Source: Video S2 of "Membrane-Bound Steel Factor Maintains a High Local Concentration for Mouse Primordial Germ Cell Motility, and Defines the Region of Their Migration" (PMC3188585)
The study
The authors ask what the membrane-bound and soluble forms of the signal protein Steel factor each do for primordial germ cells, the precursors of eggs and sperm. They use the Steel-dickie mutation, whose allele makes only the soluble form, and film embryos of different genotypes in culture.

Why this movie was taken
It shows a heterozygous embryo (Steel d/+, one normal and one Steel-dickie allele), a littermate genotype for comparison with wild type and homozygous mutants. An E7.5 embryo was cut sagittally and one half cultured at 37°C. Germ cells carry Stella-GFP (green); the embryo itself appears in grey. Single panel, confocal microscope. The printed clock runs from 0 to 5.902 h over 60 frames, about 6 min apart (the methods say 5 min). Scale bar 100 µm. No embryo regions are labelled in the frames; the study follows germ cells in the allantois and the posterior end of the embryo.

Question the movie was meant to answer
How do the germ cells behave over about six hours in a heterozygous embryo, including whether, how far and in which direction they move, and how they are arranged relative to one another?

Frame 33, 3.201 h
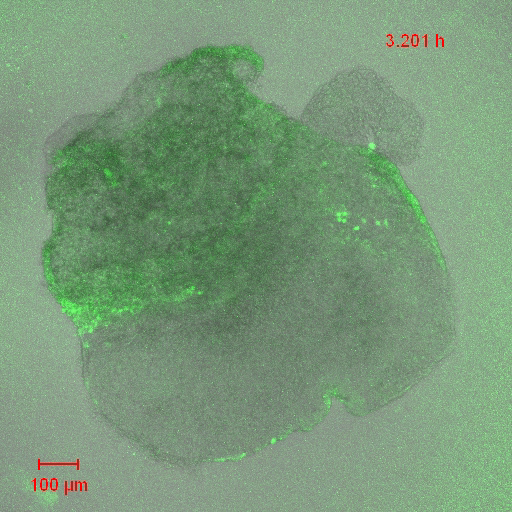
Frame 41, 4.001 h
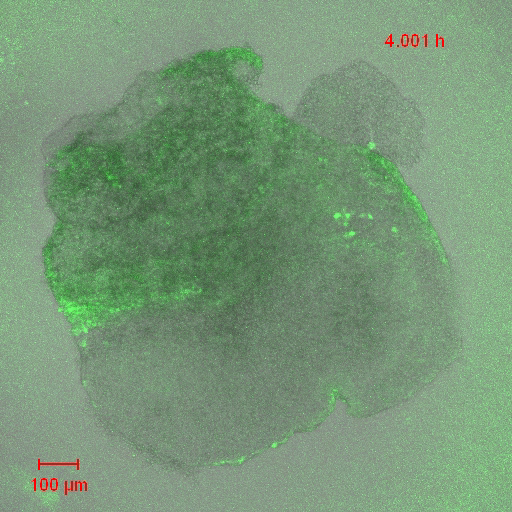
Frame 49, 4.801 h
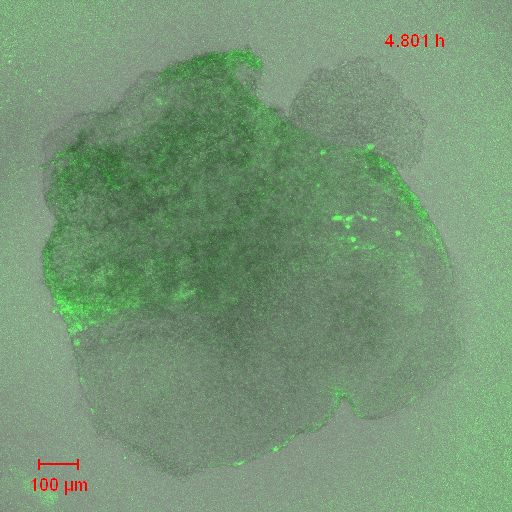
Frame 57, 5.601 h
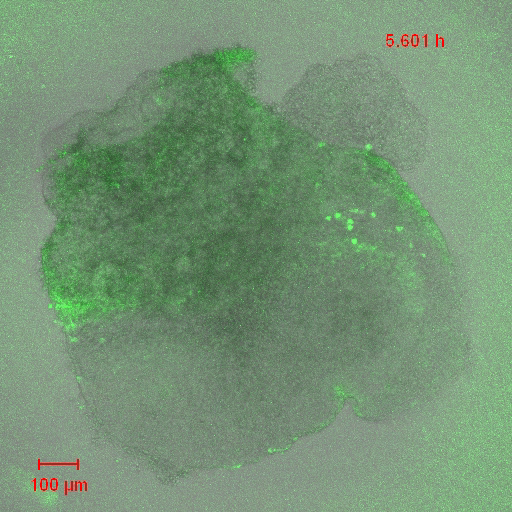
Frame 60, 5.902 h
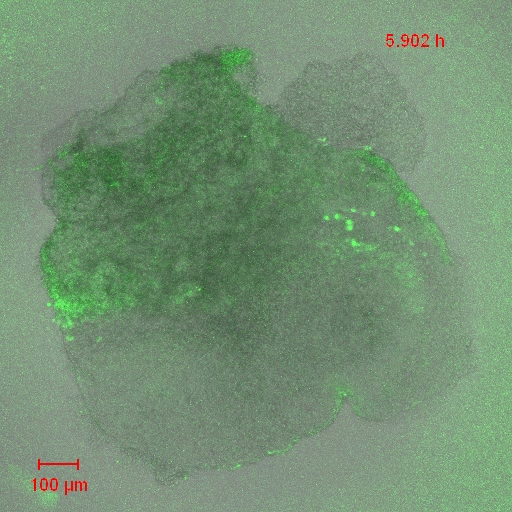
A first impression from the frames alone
A lone spot moves steadily toward and into the outgrowth base, opposite to the group's drift. Seen: it travels about 60 µm along an almost straight path from 3.2 to 5.9 h, alternating between compact and elongated or double shapes, and crosses the border while that border does not advance. Most of the scattered group pauses or drifts the other way from 4.0 to 4.8 h. Inference: if it is a germ cell, this is the straightest path in the film and points toward the presumed allantois, away from the hindgut. That raises the possibility of misdirected migration rather than loss of motility. The spot is small, and its identity is unproven.

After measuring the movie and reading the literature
One stray green spot creeps outward, not inward
In one film of a mouse embryo with one defective Steel factor gene, a single green spot the size of a germ cell, lying apart from the main germ cell group, moved about 54 micrometres almost straight to the embryo's edge beside an outgrowth; whether it is a germ cell, and why it moved, were not tested.

Tests that could not be run come first. There is no germ-cell marker beyond the single green channel, no depth data and no second heterozygous embryo, so what this spot is, why it moved, and whether the genotype matters are all untested.

What is seen: germ cells at this stage should leave the allantois base for the posterior embryo, and one spot here does the reverse. It rose 54 µm from frame 33 to 60, straightness 0.91, nearly all after about frame 40. Of 13 distinct bright tracks in the chosen box, it alone went up more than 25 µm over frames 36-60. In frames 41-49 it rose 18 µm while 7 of 7 cluster tracks moved down 3-11 µm. Over the whole of frames 36-60, however, 2 of those 7 moved up 17-19 µm, so the opposition is temporary. The border moved down to meet it, by about 7 px at x=335, rather than advancing with it. The crossing rests on two or three frames in which the spot is breaking up.

Six tissue blocks moved at most 4 px vertically, against 24 px for the spot; the method detects the earlier movement of the right edge. Against me, a fainter spot just below drifted 15 µm the same way, and an edge track outside the box scored 0.94 for straightness. A border spot also rose 61 µm over the film. Some carriage is possible.

The spot has germ-cell size and about 56-100% of the signal of five chosen cluster cells. I infer that a stray germ cell is likeliest, about even odds. Misdirected migration is weaker. By my approximate placing of the authors' line, the spot began on the extraembryonic side, and nothing I read calls the outgrowth allantois.

In other E7.5 movies, outward tracks over 25 µm were 0 of 14 in wild type, and 0 of 21 and 0 of 4 in untreated d/d. With added Steel factor there were 2 of 17, probably swaps, plus one isolated spot moving 24 µm.

The source paper, the nearest result I opened, reports distal germ cells moving wrongly when Steel factor is added. Its Fig 3C does not seem to include this spot, and Fig 5 omits heterozygotes. Searches found nothing closer, but only the open collection was searched.

Verdict: a real movement of 1 spot in 1 embryo, of unproven identity. Staining for Stella and AP2-gamma after filming, and counting outward distal tracks per genotype, would settle it.

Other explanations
(1) Autofluorescent endoderm, other motile somatic cell or engulfed fragment: 25%. For: green endoderm is widespread and a bright border spot rose 61 µm. Against: the spot is interior at first and compact like germ cells. (2) Carriage by tissue flow at the spot's depth, or by the spreading outgrowth (its widening is seen by eye, not measured): 13%. For: the neighbour spot moved -15 µm and the local green block -4 px the same way; the right edge moved up early. Against: this is a fraction of the spot's -51 to -54 µm, and other blocks and the border do not follow. (3) Dying cell or debris extruded to the free edge: 10%. For: breaks up at frames 58-60. Against: signal holds through frame 57. (4) Tracking swap or two objects: 2%; the frame panels show continuity from frame 32.

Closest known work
Nearest, opened: PMC3188585 (the source). Same system; distal germ cells move randomly or wrongly in d/d and wild-type embryos given 200 ng/ml Steel factor. What is left as new: 1 outward-moving spot, identity unproven, in 1 d/+ embryo with no addition stated. PMC6403387 (opened, passages): Smad4-deficient germ cells stay at the allantois base; retention, not outward movement. PMC12998503 (opened, passages): live E7.5-E9.5 germ cells with dynamic protrusions, so shape change is ordinary; no allantois-directed track in the passages read. PMC4754038 (opened, keyword passages): review, no match. PMC2231376, PMC3163621, PMC11348239: titles and openings only, not on this.

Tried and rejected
Local tissue flow, border advance and tracking swaps were tested; none accounts for the whole path, though a small shared upward drift remains possible. Not completed: outgrowth growth and the spot in transmitted light (the script stopped first). Grey-channel matching did not follow the spot. A first S5 run failed and was redone. S5 tracking from frame 33 ended on the stationary sister and was replaced by frames 39-60.

